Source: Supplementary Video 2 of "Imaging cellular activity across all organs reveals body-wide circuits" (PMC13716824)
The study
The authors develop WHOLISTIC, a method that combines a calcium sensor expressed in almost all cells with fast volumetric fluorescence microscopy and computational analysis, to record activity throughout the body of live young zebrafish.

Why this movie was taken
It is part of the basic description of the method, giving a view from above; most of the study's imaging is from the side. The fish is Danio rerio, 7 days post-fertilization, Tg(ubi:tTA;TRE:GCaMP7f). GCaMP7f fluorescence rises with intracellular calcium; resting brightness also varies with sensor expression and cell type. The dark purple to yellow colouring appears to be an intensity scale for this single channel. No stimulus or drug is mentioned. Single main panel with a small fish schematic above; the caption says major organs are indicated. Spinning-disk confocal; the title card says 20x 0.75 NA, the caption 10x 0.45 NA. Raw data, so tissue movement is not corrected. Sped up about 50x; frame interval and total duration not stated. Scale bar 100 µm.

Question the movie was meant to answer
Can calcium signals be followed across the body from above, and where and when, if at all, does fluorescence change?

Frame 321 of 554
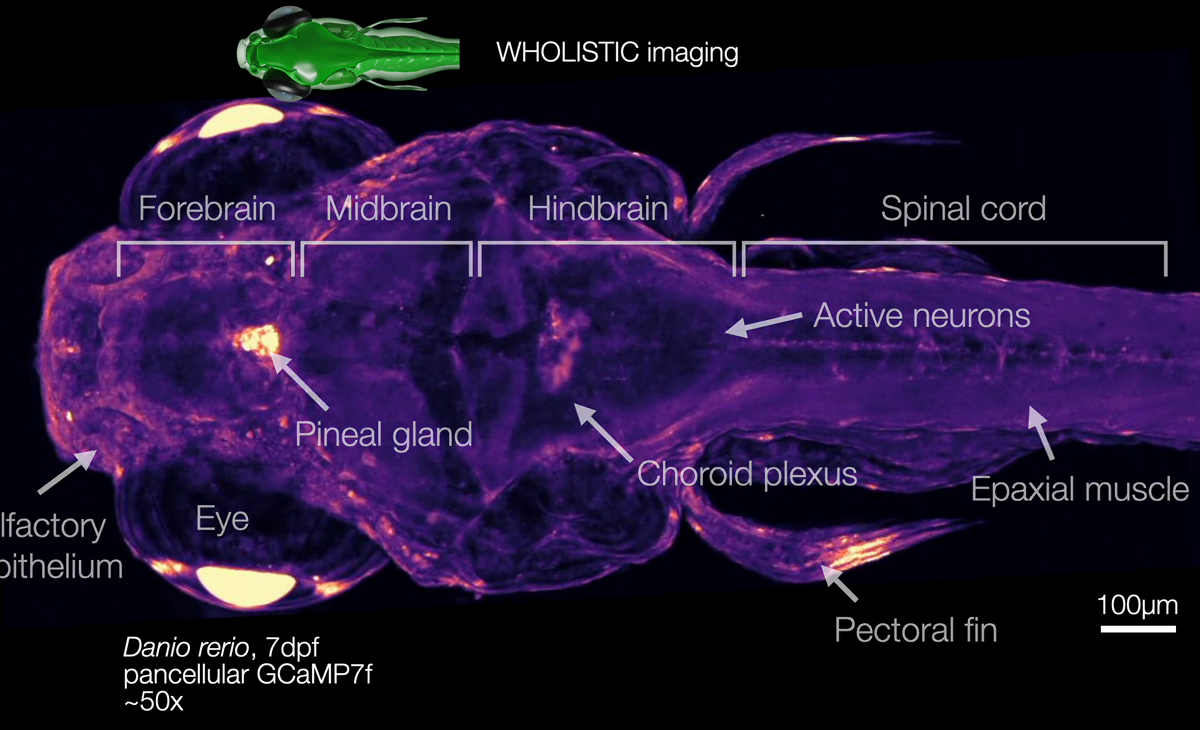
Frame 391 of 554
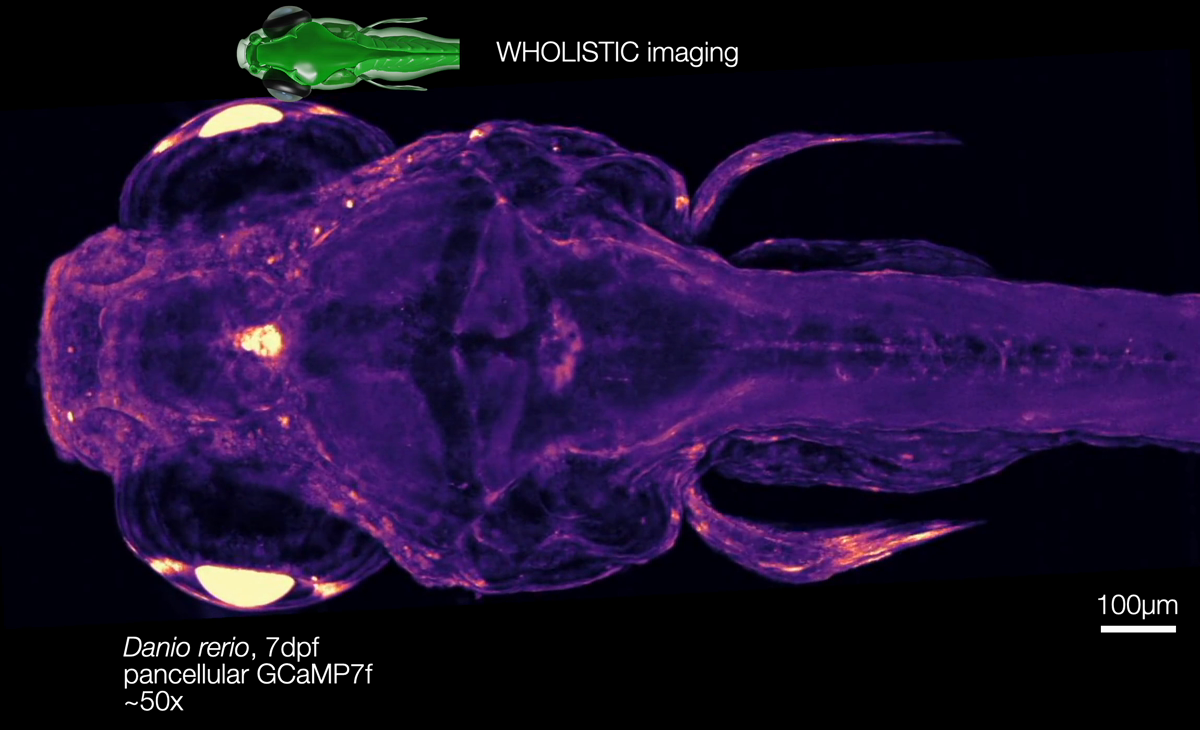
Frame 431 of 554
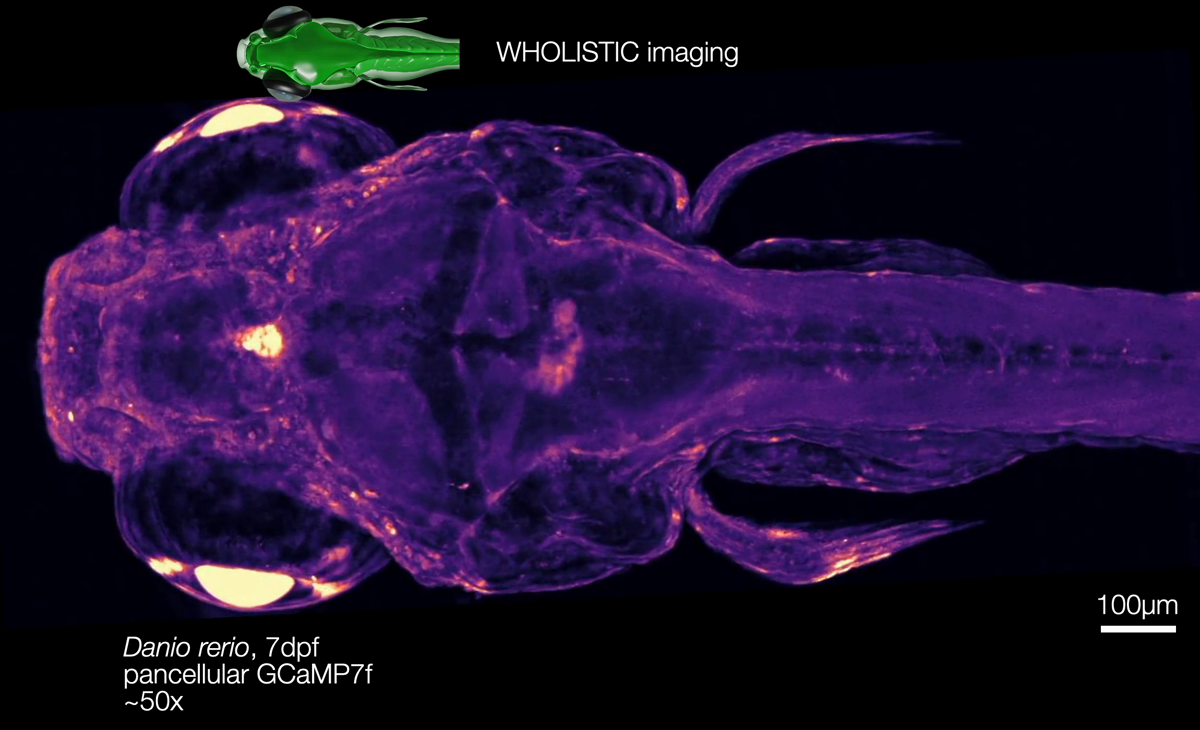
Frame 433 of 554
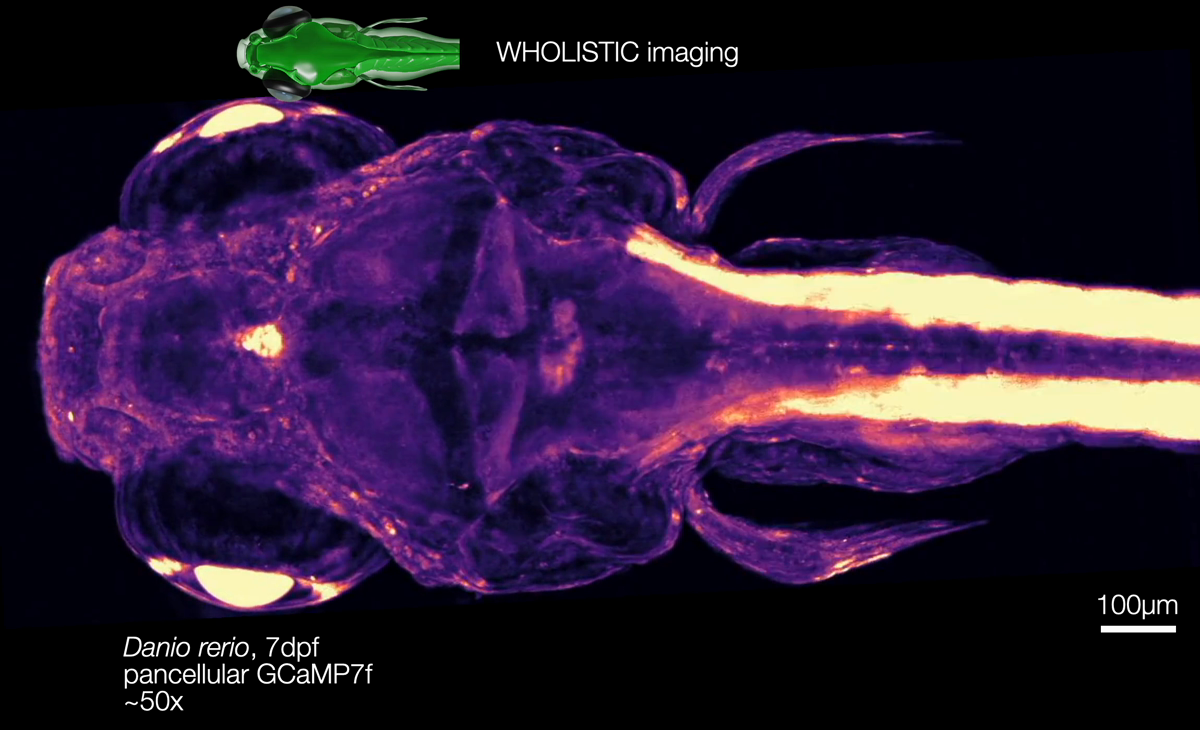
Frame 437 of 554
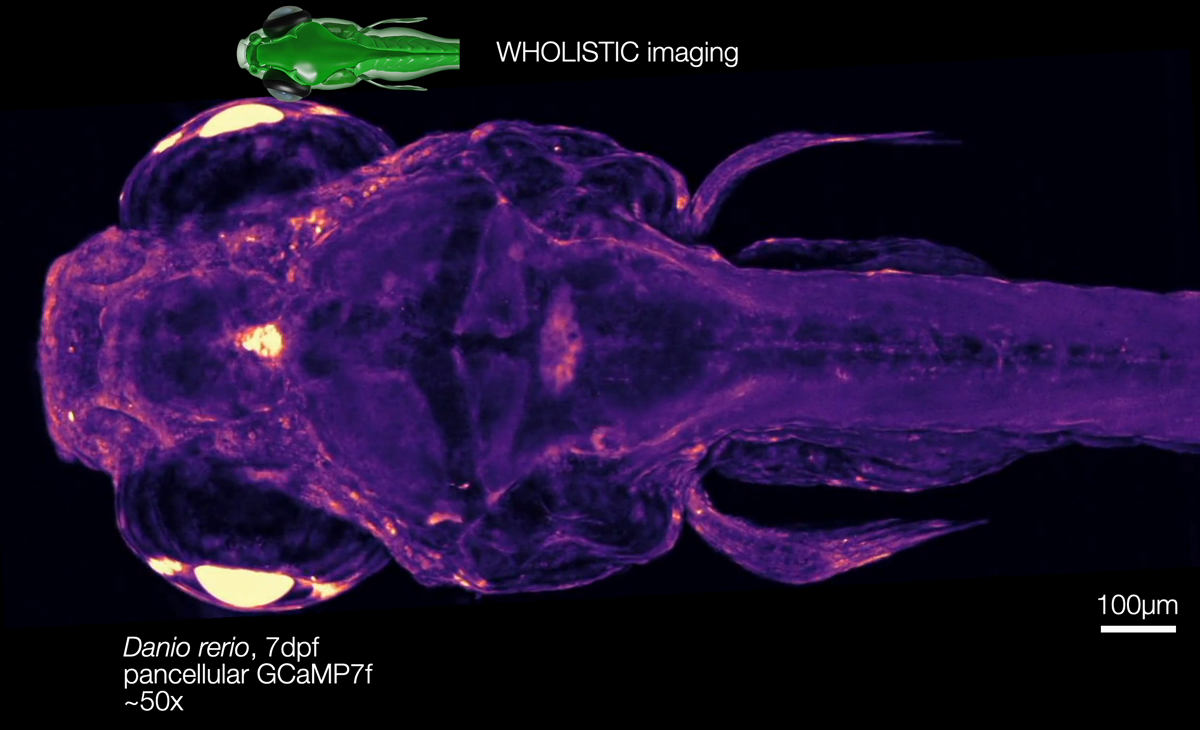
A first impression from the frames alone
Each of the three fin-muscle sheets is followed one volume later by a neural and/or surface-cell response. Seen: smooth proximal fin sheets appear at 337, 409 and 442. The next volume shows hindbrain volleys with surface flashes at 339 and 412, and a surface burst with faint spinal spots at 445. The trunk-only event at 363 has no such follower. Inference: fin movement, or the attempted beat behind it, may evoke reafferent or skin-strain signals, so these neurons would be partly sensory and not purely premotor. The alternatives are a common command with slower calcium kinetics in neurons and skin, or the order of planes within a volume. Three cases are few, and the volleys at 382, 394 and 424 have no reported fin sheet before them.

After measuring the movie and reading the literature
Fin twitches precede neuron and skin flashes
In one fish, three of three chosen fin or shoulder-muscle twitches were followed in the next image by flashing surface cells and, less consistently, neurons, but seven of ten surface bursts had no such twitch before them, so it is untested whether the fin movement causes anything.

The tests that would settle this come first: neuromuscular blockade, faster imaging, original timestamps and tail or fin tracking are not available, so no cause is established. What follows is timing in one fish.

Three of three events chosen by the first reader (337, 409, 442) are followed one sample later by surface activity (8.2, 4.0, 3.2% newly bright pixels) and hindbrain activity (4.6, 2.1, 1.1%), and two of three by clear spinal spots (5.6, 3.0, 0.5%). Circular shifts give p about 0.01, the floor, for preselected events. Almost none of the follower spots were up one sample earlier, so the step is real at this sampling. The three events differ: 337 is mainly muscle in front of the fin base, 409 a bilateral fin sheet, 442 a fin with one-sided trunk contraction.

The link is not exclusive. Counting every fin-edge rise above z 4, four of eight are followed by a surface burst; of ten surface bursts, three follow these events, one follows a weaker fin rise, and six follow neither. Spinal activity at 382 and 394 exceeds any fin follower. Hindbrain already brightens with muscle at 337, 363 and 433. The 363 event, offered as a negative control, does have surface activity, though no spinal follower.

Coupled motor bouts sampled every few seconds fit best. Seven of ten bursts coincide with a faint trunk-muscle glow (rho 0.42 at zero lag), and in the sagittal movie brain, gill and skin activity coincides with 18 trunk-muscle events, with no excess one volume later. That movie does not test fin muscle, and scattered light may contribute to the glow.

Several measurements go against this reading. The trunk events at 433, 442 and 460 have almost no surface activity in the same sample, and 460 has none after. Trunk showed no glow at 337 or 409, so a second bout or a true delay is needed. Follower values are higher after all three fin events than after all three trunk events, and trunk events alone are not significant, so some fin preference remains possible.

The source paper already reports muscle-coupled hindbrain neurons, skin, gills and midline ependyma by lag regression, without causal direction; I could read its Fig. 2 only through the legend. What remains new is the fin-first order in three events. Related papers show swim-locked hindbrain neurons, feedback-enhanced spinal recruitment and fin sensory anatomy. Reafference, a fin-first central sequence and coarse sampling cannot be separated here.

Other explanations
1. Reafference or skin strain after fin movement, about 15%. For: 3 of 3 at +1; few spots up beforehand; larger than after trunk events. Against: 6 of 10 bursts without a fin rise; 4 of 8 fin rises without a burst; hindbrain already active at 337. No blockade.
2. Fin/girdle muscle fires first in a centrally driven sequence, then the trunk, about 15%. For: fin first, then volley with trunk glow at 339 and 412. Against: 433 and the volleys at 382, 394, 424 lack a preceding fin sheet.
3. Plane order or projection across planes as sole cause, about 6%. I did not establish whether the movie is one plane or a projection.
4. Chance or motion artefact, about 4%. Discrete cells at several sites argue against motion alone, but p is at its floor for events chosen after looking.
Midline spots may include ependymal cells (paper: responses of about 15 s); the spots here halve in one sample and are near baseline in two, which looks faster, but the sample interval is not stated.

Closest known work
Nearest: PMC13716824 (source, opened): muscle-coupled hindbrain neurons, skin and midline cells. Left as new: only the fin-first, one-sample ordering in 3 events of 1 fish.
PMC6134141 (opened passages): hindbrain neurons locked to swimming in moving restrained larvae; no fin or skin.
PMC5499942 (opened passages): mechanosensory feedback raises spinal motor recruitment, active versus paralysed; acoustic escapes, not fins.
PMC7607007 (opened passages): fin-skin sensory neurons in hindbrain r7/8 and anterior spinal cord; anatomy only, judged poorly suited to fin proprioception.
PMC3281131 (abstract only): fin-tail kinematics, no calcium.
Other searches gave no closer match.

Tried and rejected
Held images counted once; the long hold before 251 excluded. Circular shifts at lags -2 to +3: fin events exceed at +1; the pooled six motor events also do for hindbrain and surface (p 0.01), but that pool includes the fin events and trunk events alone do not (p 0.07, 0.16), so the pooled result does not show that the effect is general. No correction for testing several tissues and lags. Whether follower spots were already up in the fin sample: almost none. Trunk-glow test with control regions. Video 1 test with an inactive control box; its brain box may collect muscle light. Colours were inverted through the nearest magma value, an imperfect fit, so values are display units. z-scores for sparse hindbrain and spinal counts are meaningless (MAD near zero) and not used. ROIs were hand-drawn.

